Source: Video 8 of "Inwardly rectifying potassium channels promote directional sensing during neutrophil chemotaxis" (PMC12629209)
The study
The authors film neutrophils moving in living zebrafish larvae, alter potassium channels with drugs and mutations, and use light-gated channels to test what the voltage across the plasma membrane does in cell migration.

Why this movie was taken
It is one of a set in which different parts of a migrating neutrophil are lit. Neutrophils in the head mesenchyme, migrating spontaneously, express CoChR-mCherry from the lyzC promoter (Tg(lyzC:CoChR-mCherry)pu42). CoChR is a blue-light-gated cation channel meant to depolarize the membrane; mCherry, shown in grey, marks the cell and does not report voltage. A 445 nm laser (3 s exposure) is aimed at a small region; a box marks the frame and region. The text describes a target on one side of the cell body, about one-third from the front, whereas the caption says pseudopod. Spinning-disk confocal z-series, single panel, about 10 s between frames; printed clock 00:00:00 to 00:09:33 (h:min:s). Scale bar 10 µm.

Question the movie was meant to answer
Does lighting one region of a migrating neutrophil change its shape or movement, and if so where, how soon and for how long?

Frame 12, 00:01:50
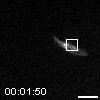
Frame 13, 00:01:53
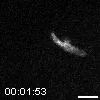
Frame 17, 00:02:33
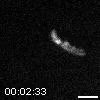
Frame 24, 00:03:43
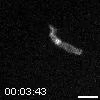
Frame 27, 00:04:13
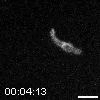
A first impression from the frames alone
The existing front bends toward the lit side and stays bent for about two minutes after a 3 s pulse. Seen: the front points 20-30° nearer the lit side by 00:02:13 and keeps this bend through regrowth until it collapses after 00:04:03, outlasting the bulge. Inference: a brief electrical or ionic input may be stored as a steering bias in the existing front, separately from starting a new protrusion. Caution: it had drifted about 10° the same way before light, and the later stalk lies along much of the same arc, which suits a curved tissue path.

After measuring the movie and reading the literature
Cell front curves after light, cause not shown
In one crawling immune cell the front curved toward the lit flank for about two minutes after a 3-second light pulse, faster than before, but its tip was already curving that way and three cells in the paper's other movies turned as much in the stretch before any light, so a lasting effect of the light is not shown.

The first reader saw correctly that this neutrophil's front curves toward the lit flank and stays curved until it collapses. The front half of the cell's centreline climbs from 20° to 29° in the 100 s before light, reads 32° just after it and 38° at 02:13, passes 47° by 02:43, peaks near 60° at about 03:45-04:00 and falls back to 32° by 05:33. The outermost tip bends sooner: 36-40° in frame 11, 67-72° at 02:13. The quoted 20-30° by 02:13 is therefore true of the tip, not of the whole leading third.

The cause is untested. This is one cell with one pulse; none of the five other movies opened lights a moving CoChR cell on its flank, the lit side was not varied against the prior turn, and no tissue is imaged.

Evidence cuts both ways. For an effect of light, the turn starts at the pulse, goes to the lit side, and exceeds a straight extrapolation of the pre-light drift in every frame from 123 to 243 s; the largest 50 s change is 15° after light against 7° before. Simple continuation is thus rejected, and so is a paused clock as a full explanation. Against, the tip had already steepened from about 30° to 41-47° by the last pre-pulse image. The one channel-less mCherry cell, later lit over its whole body, swung its front 37° in the 50 s before its pulse and continued past 110°. Three of three other cells that could be measured before their pulse swung their body axis 17-26° in 50 s, more than this cell after light, though two are branched and the measure is crude. Turns of this size therefore need no light in the cells counted.

The abrupt step at the pulse is hard to read. Methods state that the series was paused to draw the target, the display is rescaled about 1.4-fold there, and the control also steps at its pulse, but Video 9 does not. A non-directional push on extension remains possible.

A stored sideways electrical signal is weakened by the paper itself: the voltage reporter fell across the cell, and the authors told referees they could not observe localised depolarisation. The front also holds no fixed angle, and the cell retracts rather than following the new heading.

Fig. 4C shows the first 43 s of this bend, but the text discusses only the 30 s flank protrusion. Steering by side light is published with PI3K (PMC10553818), and short directional memories are described (PMC7877599). Lighting the flank opposite to a pre-existing turn, with sham pulses and a true clock, would settle it.

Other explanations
1. Light stored a lasting sideways bias in the existing front (reader's claim), about 12%. For: onset at the pulse, lit side, faster than prior trend. Against: tip already turning that way; no fixed bend is held (it steepens to 233 s, then straightens); the cell does not move off on the new heading but draws back; ASAP3 falls across the whole cell and the authors could not see localised depolarisation. A local ionic effect is untested.
2. Light gave a non-directional push to front extension along a direction already chosen, about 20%. For: tip leaps and length rises 35 to 40 px at the pulse; front then reaches farther. Against: Methods say the series was paused to draw the ROI, so the 3 s may be longer; the channel-less control also steps 2.0 px at its pulse against 0.1-0.9 px in neighbouring intervals. But Video 9 shows no unusual front change at its pulse (correlation 0.941 against 0.944-0.969), and Video 7 already changes in the interval before its pulse (0.866), so a hidden pause is not established across movies.
3. Measurement artefact (threshold, rescaling, z-tilt in the projection), about 8%. Against: several thresholds agree and the bend is plain by eye. Turning in z remains unseen.

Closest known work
Nearest: PMC10553818 (passages opened): local opto-PI3K at one lateral edge of moving HL-60 cells makes them turn toward the light and persist, by continuous turning. Same: side light steering an existing front. Differs: PI3K, not a cation channel; stimulus kept on the cell edge; in vitro; many cells.
PMC8595366 (passages opened): transient receptor activation at the rear of HL-60 cells mostly fails to reverse them; says polarised neutrophils often steer their original front. Differs: rear stimulus in straight channels.
PMC7877599 (passages opened): pseudopod-position memory of about 20 s and polarity memory of about 2 min, with similar types of memory in neutrophils. Differs: no light or voltage.
PMC5614560 (search abstract only): HL-60 pseudopods and direction changes in collagen.
PMC12629209 (source, opened): focal CoChR light promotes the lit pseudopod (8/10) and flank protrusions (7/10).
Left as new: only a possible two-minute re-aiming by one brief cation-channel pulse in vivo, which 1 cell cannot establish.

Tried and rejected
Frame 12 whole-mask angles: the box was segmented as cell, so it was re-measured with the box blanked. Brightening after light as biology: background and noise rise by the same ~1.4x. Whole-frame differences at the pulse: inflated by the box; box-free regions used instead. My own first reading that the bend simply continues the earlier drift: rejected by extrapolation. Hidden pause as a full explanation: rejected. Fixed arc as proof of tissue guidance: not accepted. Videos 7 and 9 as repeats: lit elsewhere, cells branched. Video 4 as base rate: 11 frames, multi-lobed cell.

